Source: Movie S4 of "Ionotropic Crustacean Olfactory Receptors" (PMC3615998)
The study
The authors ask what kind of receptor detects odours in the spiny lobster, Panulirus argus. They study which receptor genes and proteins the olfactory receptor neurons (ORNs) express, and use calcium imaging to test how these neurons respond to odours.

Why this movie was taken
It is one of a set of four recordings, from a single ORN cluster, with different stimuli (a complex food extract or one single odorant). Here the stimulus is acetylcholine, 1 mM, in 1 s pulses given repeatedly to the sensilla; the related figure legend gives three applications about 60 s apart. The cluster is imaged in situ in an excised piece of antennule. Cells are loaded with the calcium indicator fluo-4/AM. Pseudocolour shows relative fluorescence change after background correction; dark blue is low, and green to red appears to be higher (no colour bar is visible in the two frames seen). All four movies were processed equally. The counter shows real time, 0 to 187.2 s, about 1.2 s per frame; a short subtitle marks each stimulus. No scale bar is given.

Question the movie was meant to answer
How do the cells of this cluster respond, if at all, to repeated pulses of acetylcholine?

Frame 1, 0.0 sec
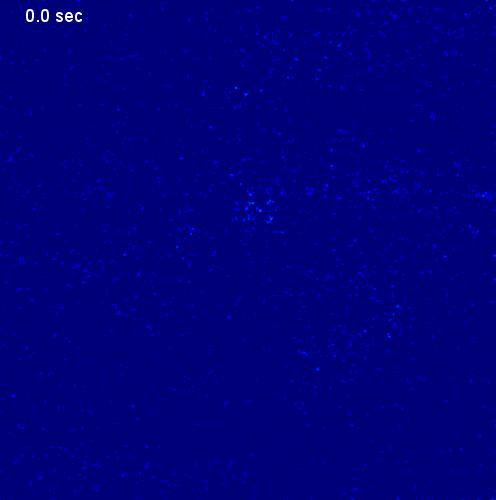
The olfactory receptor neurons (ORNs) of this cluster are quiet at the start, with no cell body showing a clear calcium rise. Only faint, scattered speckle breaks the uniformly low signal, slightly denser in a few patches, and none of it fills out a soma. Because the map shows fluorescence change, resting neurons are nearly invisible: the dark field means little change from baseline, not absent cells or zero calcium.

In spiny lobsters, each aesthetasc sensillum on the antennule is served by a cluster of some hundreds of bipolar ORNs. Their dendrites run into the hair, where odorants reach the receptors, and their axons project to the brain's olfactory lobe. Excitatory odorants depolarise the dendrite; calcium can then enter through transduction channels and, as the soma depolarises, through voltage-gated channels. Fluo-4 reports that rise in the soma, more slowly than the spikes themselves. Some lobster ORNs also burst spontaneously, so an isolated flash need not be an odour response.

The test is whether 1 mM acetylcholine, applied to the sensilla as an odorant, excites many ORNs or only a few. If receptors differ between cells, probably only a subset will respond, and repeated pulses should recruit the same cells each time.

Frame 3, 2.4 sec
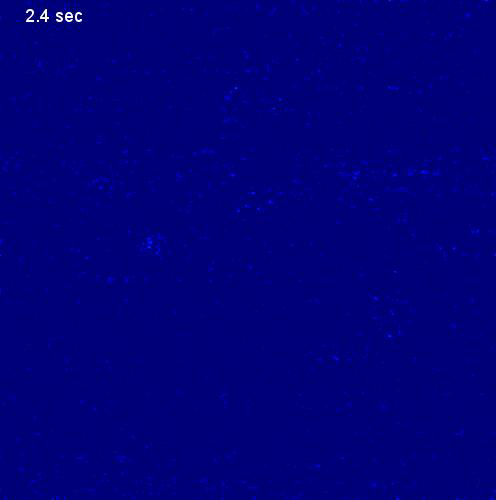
The ORNs remain at rest: no acetylcholine pulse has been marked yet, and no cell body shows a clear calcium rise over these 2.4 s. The soma-sized patch of speckle near the middle of the cluster thins out, and another, equally faint, appears to one side of it in the latest frame only. Both stay close to the noise, so neither counts as a response. They could be the tail and the start of small spontaneous calcium transients in two neurons, but shot noise over brightly loaded somata, amplified in a fluorescence-change map, would look much the same. A real transient in the second cell should grow and fill the soma over the next second or two.

This quiet stretch gives the baseline: nothing so far suggests strong, synchronous spontaneous firing across the cluster that could be mistaken for an odour response.

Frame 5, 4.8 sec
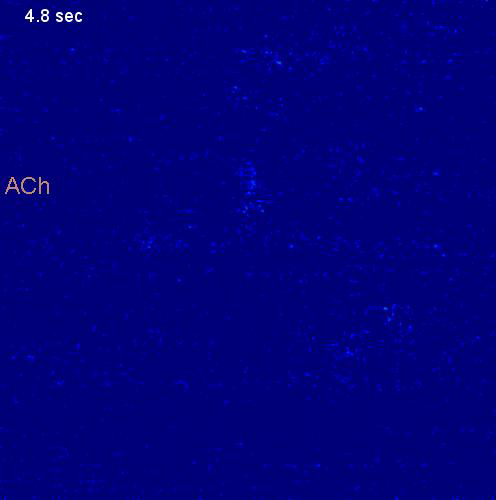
The first acetylcholine pulse is now marked, but the ORNs show no clear calcium response yet: no soma has filled with signal. This is too early to call a failure, because the marker probably leads the odorant. In the sister recordings of this cluster the marker also comes on at 4.8 s, yet the cells excited by the food extract or by arginine begin to rise only at 10.8 to 12.0 s. So about 6 to 7 s probably belongs to delivery, and only what follows to transduction, depolarisation and calcium entry in the soma.

One or two adjoining cells near the middle of the cluster carry faint, elongated speckle, which had already appeared before the pulse was marked and has barely strengthened since. If real, it is probably spontaneous activity rather than a response. Fainter patches elsewhere are new in this frame but remain close to noise.

The candidate second cell from the last note has not grown or filled in, which favours noise over a transient.

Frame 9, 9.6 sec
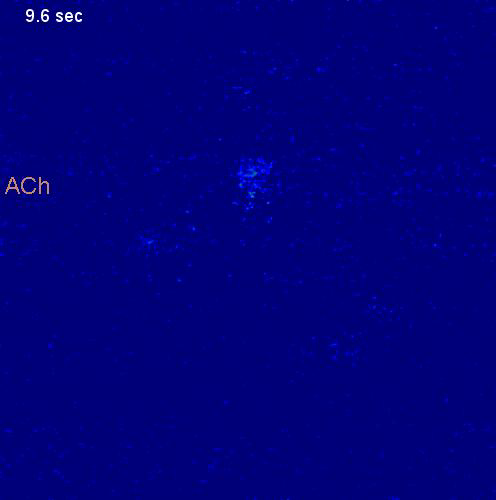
One neuron near the middle of the cluster may now be starting a calcium rise, while the other ORNs stay silent. Between 4.8 and 8.4 s the upper part of the central patch faded as the lower part persisted. Within the last 1.2 s the upper part brightened and filled much of a soma-sized area. That separate timing suggests two adjoining neurons rather than one, and the jump exceeds the earlier flicker, although it is still weak and rests on one frame.

The rise is probably spontaneous. The cell brightens almost 5 s after the marker, but in the sister recordings of this cluster even the strongest responders are still dark at 9.6 s, so the odorant has probably not arrived. This spot also flickered before the stimulus was marked. A rise at the same delay after the next pulse would argue the other way.

The other faint patches mentioned earlier have not grown into clear transients, so acetylcholine has so far caused no broad excitation.

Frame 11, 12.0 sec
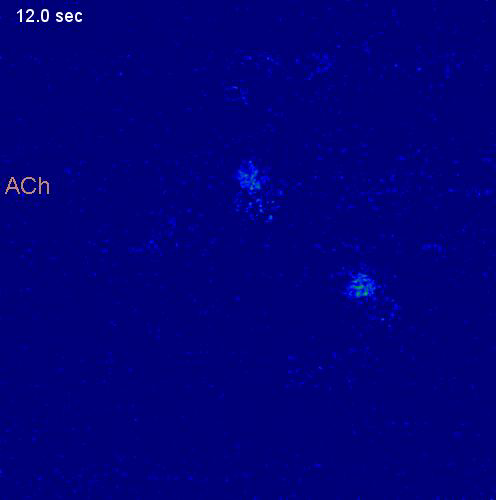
A second ORN, some distance from the central pair, has fired a clear calcium transient. Its soma was barely above noise at 10.8 s, yet 1.2 s later it holds one of the strongest signals so far. So abrupt a rise, confined to one cell body, is what a burst of spikes opening voltage-gated calcium channels would probably produce. A fainter patch beside it may be a neighbour, but is not yet a clear response.

The timing fits an acetylcholine response. The rise comes about 7 s after the marker, but cells excited by the food extract or by arginine in the sister recordings of this cluster also first show strong signal at 12.0 s, so the odorant probably reaches the sensilla only about now. One coincidence is not proof, and the cell must repeat it.

The upper central neuron's rise now looks real: it strengthened into a compact soma by 10.8 s and is slightly dimmer now. It started about 2.4 s earlier, before the odorant had probably arrived, so spontaneous bursting remains likelier for that cell. Speckle below it thinned and returned meanwhile, consistent with a separate cell. Most of the cluster stays silent.

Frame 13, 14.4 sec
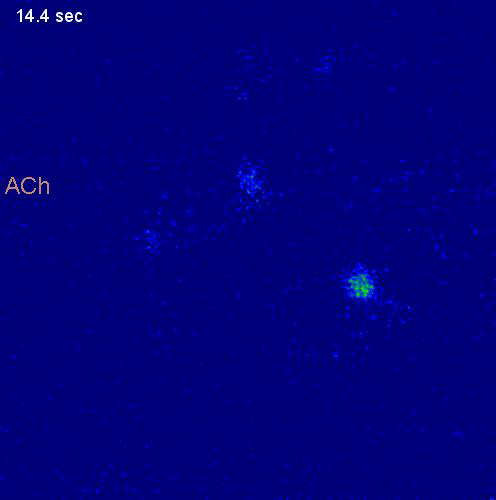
The second ORN is still gaining calcium: the strong signal spreads through more of its soma at each step from 12.0 to 14.4 s, with no decline yet. Fluo-4 binds calcium within milliseconds, so dye lag cannot explain a climb this long. Entry probably still exceeds extrusion and buffering, as sustained or repeated firing would cause. The sister recordings of this cluster show the same course after 1 s pulses of food extract or arginine, with somata still brightening several seconds after onset, so a continued climb is what an odour response would give.

The upper central neuron held its signal until 13.2 s, then dimmed and broke into speckle by 14.4 s, as its calcium was presumably cleared. One cell falls while the other rises, so their activity is not synchronous.

The possible neighbour of the second ORN has not developed a transient. A very weak patch far above the central pair has been slightly raised since 12.0 s, the same frame in which the second ORN fired. It may be a weakly excited cell, but is still near the noise, as is the rest of the cluster.

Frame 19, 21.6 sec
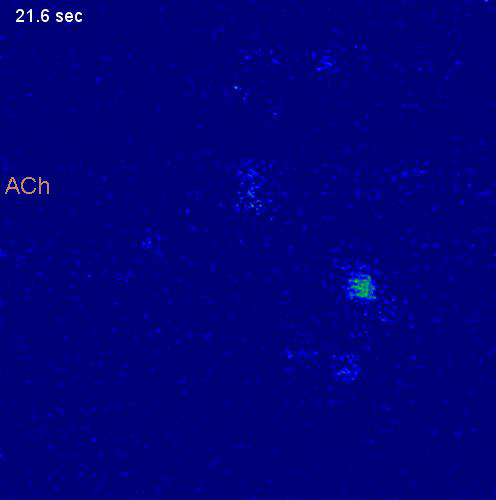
The second ORN has stopped gaining calcium and now holds a plateau: its soma stays strongly lit from 14.4 to 21.6 s, with only frame-to-frame flicker and no sustained decline. Entry and clearance are probably near balance, as continued firing could maintain, or clearance is very slow, perhaps slowed further by calcium binding to the dye. So long a signal after a 1 s pulse is normal here: in the sister recordings, cells excited by the food extract or by arginine also stay lit for about 10 to 40 s.

The central pair faded by 16.8 s, brightened at 18.0 s and flickered afterwards, so the fall I attributed to calcium clearance at 14.4 s was not a lasting recovery. Weak repeated transients or noise would both fit.

Two very weak patches have also been raised since the second ORN fired. One lies far above the central pair, the other on the opposite side of that pair from the second ORN. Each is at most about a fifth as strong, and the second flickered before the pulse, so repetition must decide whether they respond. Below the second ORN, a soma-sized patch fills in only at 21.6 s. It may be a third neuron becoming active, but needs to persist.

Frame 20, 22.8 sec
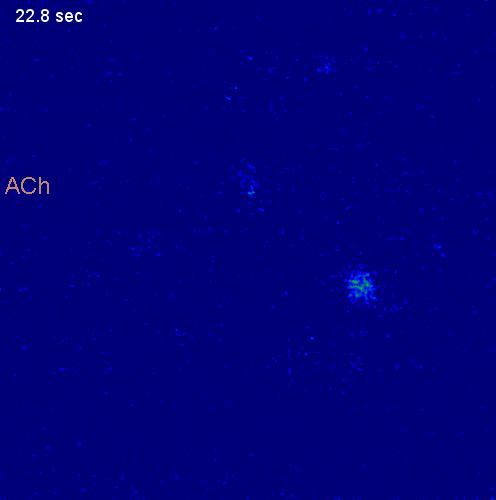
The second ORN still holds raised calcium, but its signal is weaker than 1.2 s ago: the strongest part has broken from a nearly solid core into strands within the same soma. This could be the start of recovery, with pumps and exchangers beginning to outpace calcium entry as firing slows. One step is not enough to say so, because the plateau has flickered before. The central pair and the fainter patches dimmed in the same step, and separate neurons are unlikely to clear calcium in unison, so part of the drop is probably a frame-wide fluctuation in the measurement.

The candidate third neuron below the second ORN has lost its soma-sized signal and is back near noise. It failed the persistence test, so I no longer count it as probably active.

Only one ORN therefore carries a strong, sustained signal, about 18 s after the pulse was first marked, and its link to acetylcholine remains untested until the next pulse.

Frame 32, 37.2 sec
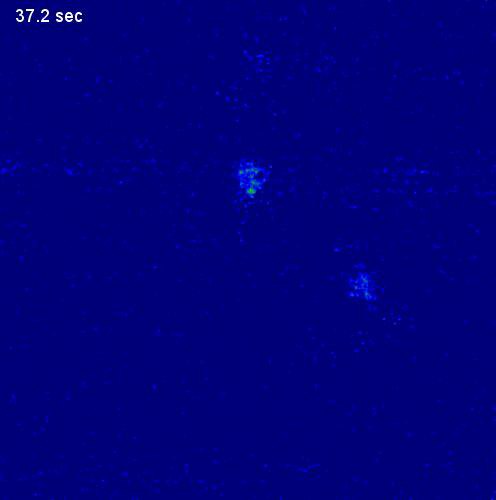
The second ORN is recovering slowly. Its signal weakens from about 22.8 s, falls to half its peak by 32.4 s, and by 37.2 s only a weak soma remains. Pumps and exchangers are probably now clearing calcium faster than it enters as firing wanes. This gradual fall argues against a lasting step from tissue shift, and the central patch's opposite course rules out a purely frame-wide drop.

That central patch fills in from 24.0 s, strengthens to 30.0 s, fades by 34.8 s and partly returns at 37.2 s, so calcium is probably rising in repeated episodes. The signal sits mainly over the upper cell. Although it looks like one compact body, the sister recordings show two adjoining somata here, so I keep two neurons.

The central rise begins about 12 s after the second ORN fired, and its return comes after the marker has gone, with no new pulse marked. Spontaneous bursting is therefore likelier for this cell than direct acetylcholine excitation. The second ORN's link needs a repeat. The two weak patches that rose with it have sunk back toward noise.

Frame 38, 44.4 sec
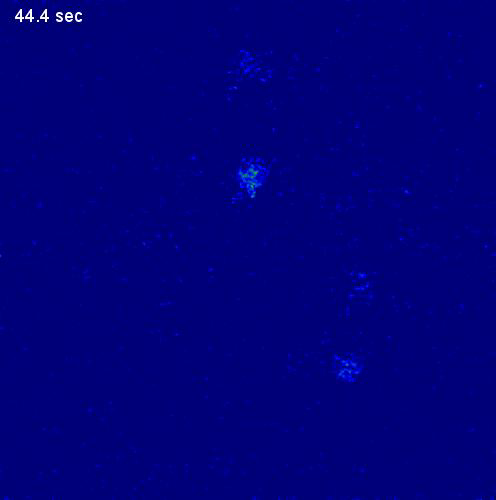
A further ORN, below the second ORN, appears to start a calcium rise with no acetylcholine pulse marked. Its soma is indistinguishable from noise at 43.2 s, yet compactly filled 1.2 s later. The abrupt onset in one cell body resembles the second ORN's at 12.0 s and would fit a burst of spikes admitting calcium. It comes about 40 s after the pulse was first marked, so spontaneous activity is the likelier cause, but it rests on one frame. It may be the candidate I dropped at 22.8 s.

The second ORN continues its slow recovery, falling to sparse speckle by 44.4 s, so its calcium is nearly back to baseline before any second pulse. That will make a repeat response easier to recognise.

The central neuron stays raised, flickering without a lasting trend, so the partial return at 37.2 s was not brief; continued firing probably sustains it. A fainter soma-sized patch above it has persisted since 40.8 s and may be another weakly active neuron.

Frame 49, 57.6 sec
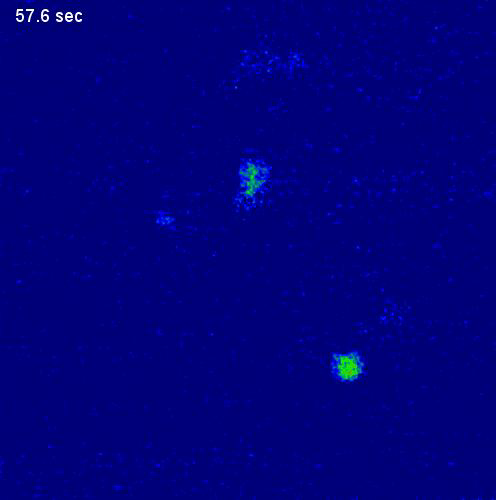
The third ORN, below the second, now has a clear, strong calcium rise, again with no acetylcholine pulse marked. The abrupt onset I reported at 44.4 s did not last: its soma was nearly empty at 46.8 s, so that was a brief transient or noise. The sustained rise starts at 48.0 s, dips at 49.2 and 52.8 s, then jumps to a solidly filled soma at 54.0 s and holds. Such steps would fit repeated spike bursts, each adding calcium before the last is cleared. Starting more than 40 s after the pulse was marked, it is probably spontaneous. Because its calcium is already high, this cell will be a poor test of the next pulse unless it recovers first.

The second ORN is back near baseline by 55.2 s, completing its slow recovery and ready for that test. The upper central neuron flickers but reaches its strongest signal so far at 57.6 s. A small patch beside it, first seen at 51.6 s, has grown steadily, so another weakly active cell is probably gaining calcium without a stimulus.

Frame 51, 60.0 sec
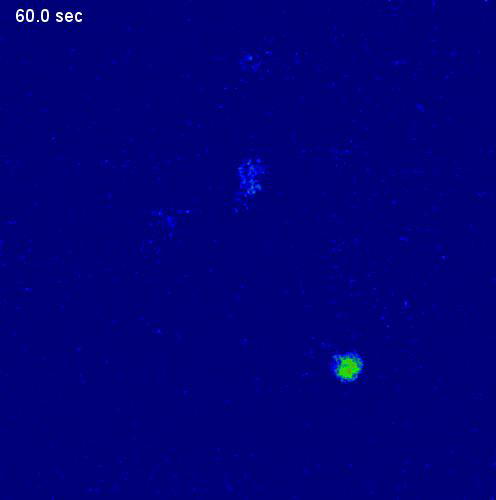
The third ORN still holds high calcium, while the central neuron appears to be losing its own, with no second acetylcholine pulse marked yet. The third cell's soma stays solidly filled from 57.6 to 60.0 s, its core slightly stronger by 58.8 s, so entry and clearance are probably near balance at a high level, as continued firing could maintain.

The central neuron weakens over two successive steps, from a strong core to faint speckle. Clearance by pumps and exchangers as firing wanes would fit, but this cell has dipped and returned before. The weak patches above and beside it dim too. The third ORN's steady signal argues against a large frame-wide loss, though a small baseline shift would affect the weakest signals most.

The second ORN remains near baseline. With pulses about 60 s apart, the next is due within seconds and should find it quiet, the third ORN already active and the central neuron partly recovered.

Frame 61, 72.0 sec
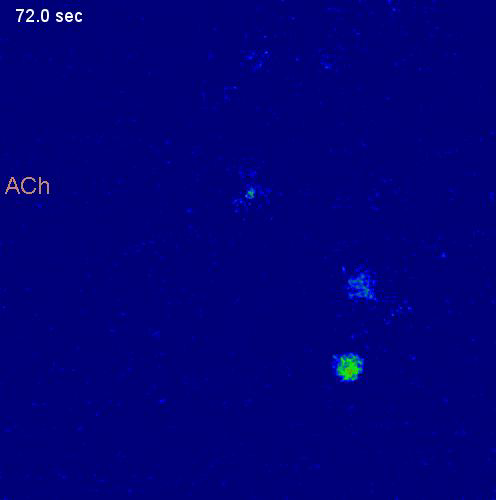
The second ORN appears to be responding to the second acetylcholine pulse. At 69.6 s its soma, above the third ORN, was indistinguishable from noise; a faint trace shows at 70.8 s, as the pulse is marked, and by 72.0 s signal covers a soma-sized area. It had jumped at 12.0 s before, so its two onsets are 60 s apart, the nominal pulse interval. The marker is the irregular part, 66 s after the first, and cells excited by arginine in the sister recording rise at these same two times. The cell's delay to the odorant therefore looks constant, which favours an acetylcholine response, probably through receptor current that depolarises the soma and admits calcium. A chance spontaneous burst is now much less likely.

The third ORN weakens sharply at 68.4 s but is already recovering at 69.6 s, before the pulse is marked, so its renewed calcium rise probably reflects ongoing bursting.

The central pair partly recovered to 66.0 s, then faded to a small spot by 72.0 s, with no sign yet of excitation. The weak patch far above this pair, which rose with the second ORN at the first pulse, is slightly raised again. Most of the cluster stays silent.

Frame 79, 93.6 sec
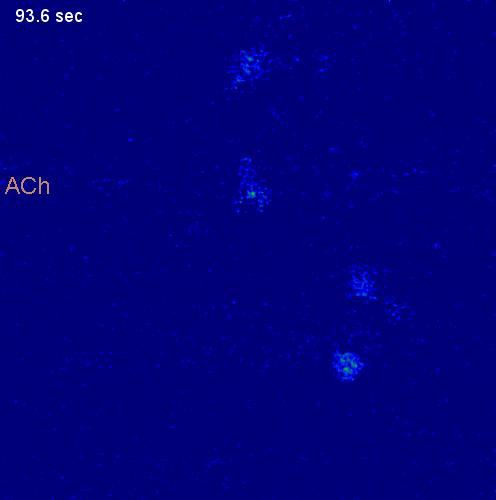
The second ORN's calcium rise after the second acetylcholine pulse is confirmed. Its soma strengthens by 75.6 s, holds to about 83 s, falls to half its peak by 91.2 s and is weak by 93.6 s as clearance presumably overtakes entry. Two sustained rises in this cell, with onsets 60 s apart and near-baseline calcium between them, favour an acetylcholine response. This one is slightly weaker, perhaps through adaptation or receptor desensitisation. The two weak patches seen after the first pulse, far above the central pair and on its opposite side, also rise again within a few seconds of the second ORN's onset and then fade, so they may be weakly excited neurons.

The third ORN behaves differently: its calcium falls by 79.2 s, recovers by 82.8 s, nearly vanishes at 90.0 s and partly returns by 93.6 s. With the 68.4 s dip, the lows fall about 11 s apart, suggesting rhythmic bursting. Other work on lobster ORNs found each such burst accompanied by a calcium oscillation, at 0.015 to 0.9 Hz [PMC3325939]. The pulse did not obviously alter the rhythm.

The central patch lengthens at 75.6 to 79.2 s, then its upper part fades while the lower stays, further evidence of two neurons. A patch farther above fills in clearly only at 93.6 s and needs to persist.

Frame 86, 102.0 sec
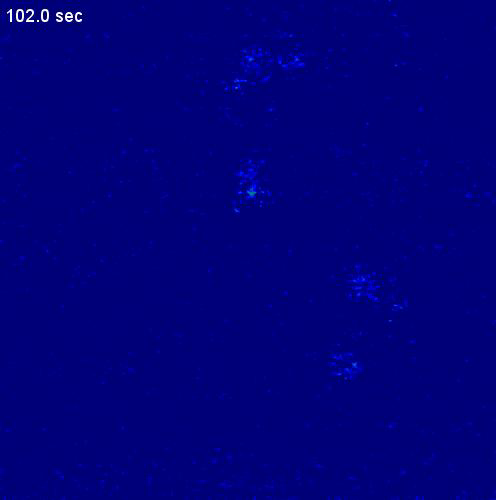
The third ORN completes another calcium cycle, strengthening my reading of it as a rhythmic burster. Its soma fills strongly by 94.8 s, holds to 96.0 s, then weakens to a low at 100.8 to 102.0 s. That low again comes about 11 s after the last, so the rhythm has run from before the second pulse to well after it without an obvious reset. Each rise probably reflects a spike burst admitting calcium, and each fall its clearance during the pause.

The upper central body brightens between 94.8 and 96.0 s, holds to 99.6 s, then fades, while the lower spot changes less. This supports two neighbouring neurons, the upper one probably bursting spontaneously, since its rise starts over 20 s after the pulse was marked.

The second ORN stays weakly raised, so its recovery is incomplete. The patch farther above persisted before fading, making a weakly active neuron plausible. No new pulse has been marked.

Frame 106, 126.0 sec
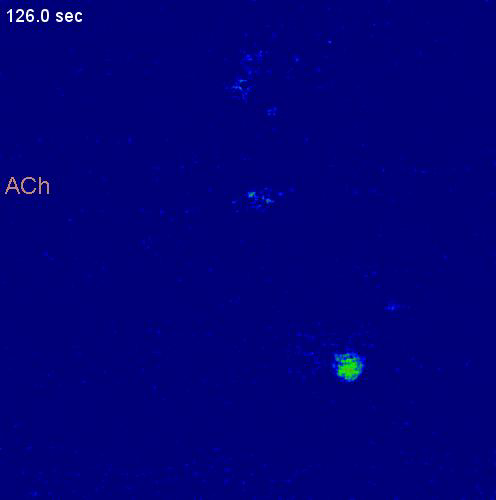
The second ORN recovered well before the third acetylcholine pulse, now marked. Its residual calcium reaches baseline by 106.8 s, returns faintly at 108.0 to 109.2 s, and is gone by 114.0 s, as pumps and exchangers presumably finish clearing it. It is quiet at 126.0 s, but no response is due yet: its first two onsets, at 12.0 and 72.0 s, predict a third near 132 s if the odorant arrives every 60 s, whatever the marker's timing. A rise then would strengthen the case for an acetylcholine response.

The third ORN keeps cycling. It refills by 105.6 s, falls to a deep low at 112.8 s, refills, dips at 120.0 s, and is low again at 123.6 to 124.8 s before brightening at 126.0 s. The lows at 112.8 and 124.8 s continue the 11 to 12 s rhythm, with an extra dip between them and a shallower trough than at 102 s. Its high calcium predates the pulse and cannot be credited to it.

The upper central neuron flashes weakly at 108.0 s and is dark by 114.0 s, while the lower one stays weakly active, further supporting two separate cells.

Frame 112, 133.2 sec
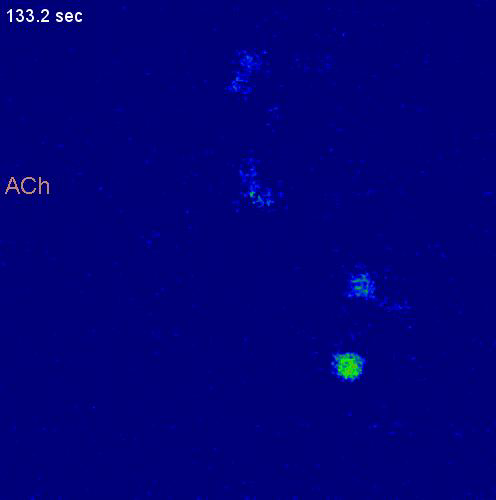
The second ORN responds again to the third acetylcholine pulse. Its soma, near baseline through 129.6 s, shows a faint trace at 130.8 s, fills by 132.0 s and strengthens by 133.2 s. Its three onsets, at 12.0, 72.0 and 132.0 s, are 60 s apart to within one frame, and arginine-excited cells in the sister recording rise at the same times. Acetylcholine excitation at a constant delay is therefore the best explanation; the unequal gaps from the markers reflect the markers, not changing sensitivity. The weak patch far above the central pair rises too, and the one on the opposite side begins to, both just above noise.

The upper central neuron refills at 127.2 s, about 5 s before the second ORN, and brightens most at 130.8 s. It led the second ORN at the first pulse and lagged it at the second. With no fixed timing, and with unprompted rises as near 96 s, its activity is probably spontaneous.

The third ORN dips partially at 128.4 and 132.0 s but never empties, and is high again at 133.2 s. These dips are shallow and quick. Its last longer low was at 124.8 s, so this interval is too short to test the 11 to 12 s rhythm. Most other cells remain silent.

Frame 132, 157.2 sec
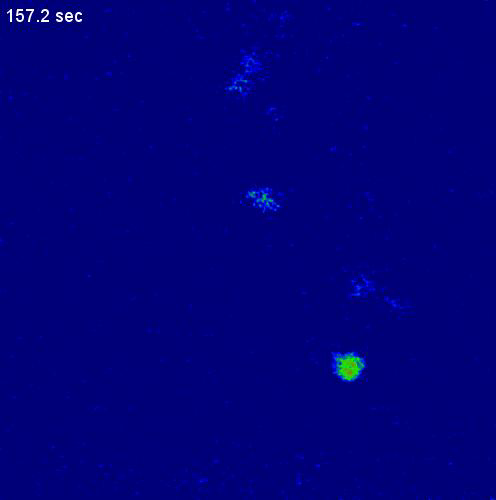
The second ORN completes its third response: its calcium strengthens to about 135.6 s, holds to 142.8 s, reaches half its peak by 150.0 s and is weak by 157.2 s as clearance presumably overtakes entry. The response again outlasts a 1 s pulse by many seconds, so prolonged firing or slow calcium removal probably shapes it. It is slightly weaker and shorter than the second, as the second was than the first, which would fit lasting adaptation or desensitisation. The two weak patches that follow this cell also fade back to noise. A faint strip beside its soma remains as the soma fades, so it may belong to a weakly active neighbour.

The third ORN falls at 136.8 s, refills by 138.0 s, dips again at 148.8 to 150.0 s and is strong from 151.2 s, reaching its highest level so far at 154.8 s. These main lows follow the one at 124.8 s at 12 s intervals, so its rhythm continues, but the troughs are shallower as its average calcium rises.

The upper central neuron loses its signal by 136.8 s, with only faint flickers later, while the lower one gains steadily. Two weak bodies farther above also strengthen slowly, without a step at the pulse, so their rise is probably spontaneous or baseline drift.

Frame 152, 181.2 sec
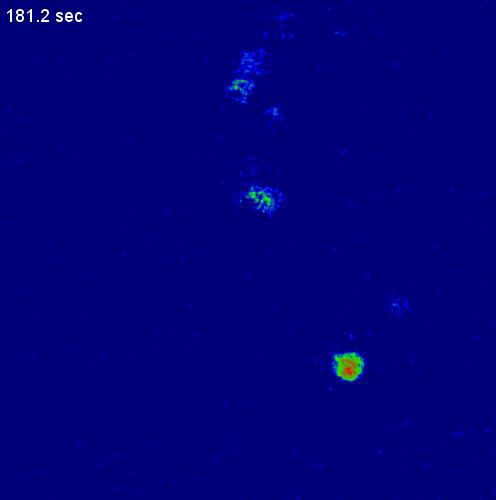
The second ORN returns to baseline after its third response, completing the pattern expected of an acetylcholine-excited cell: its soma is barely visible at 160.8 s and lost in noise from 165.6 s, and it stays quiet with no new pulse marked. The faint strip beside it persists and looks rounder by 181.2 s, supporting a separate, weakly active neighbour.

The third ORN stays high throughout, stronger from 169.2 s on. Its one distinct dip, at 160.8 s, comes 12 s after the last low, so the rhythm may persist as a shallow ripple; after that its calcium never falls far. Entry now outpaces clearance for most of each cycle, as steadier firing would cause.

The lower central neuron gains calcium to about 169.2 s, then holds with flicker. The upper one appears at 165.6 s and fades by 177.6 s, so the two are distinct. Both rises come over 30 s after the second ORN's onset, so they are probably spontaneous. The weak bodies farther above strengthen too. Several cells climbing together without a stimulus could mean slow calcium loading in the excised tissue, or baseline drift in the fluorescence-change map. Acetylcholine thus clearly excites only one of the visible neurons, and perhaps two others weakly.

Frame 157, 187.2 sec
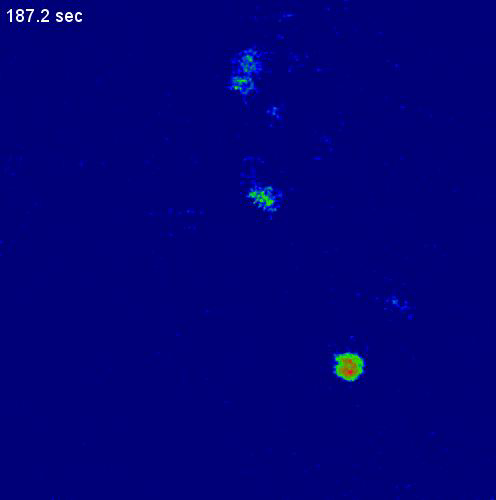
The cluster ends the recording with the same few neurons active and no new odour response. The third ORN holds high calcium at every 1.2 s step, with a slightly weaker core at 183.6 s that recovers by 186.0 s. Continued firing would explain this, though poor calcium handling in a cell of the excised tissue might too; 6 s is too short to test its 11 to 12 s rhythm. The lower central neuron and two weak bodies farther above reach their strongest signals of the movie, continuing their slow, unprompted climb. The upper central neuron flickers weakly at 184.8 s and fades again, so the pair's separate timing persists.

The second ORN remains quiet about 55 s after its third onset. Across the movie, it alone rose strongly at each 60 s stimulus time and recovered between them, and two weak patches followed the same pattern near the noise. Acetylcholine therefore probably excites a very small subset of these ORNs. The sister recording with aspartate shows other cells rising at the same times but none at this cell's approximate place, which argues against a simple flow effect. The receptor remains unidentified, and weak or inhibitory responses elsewhere could be missed.

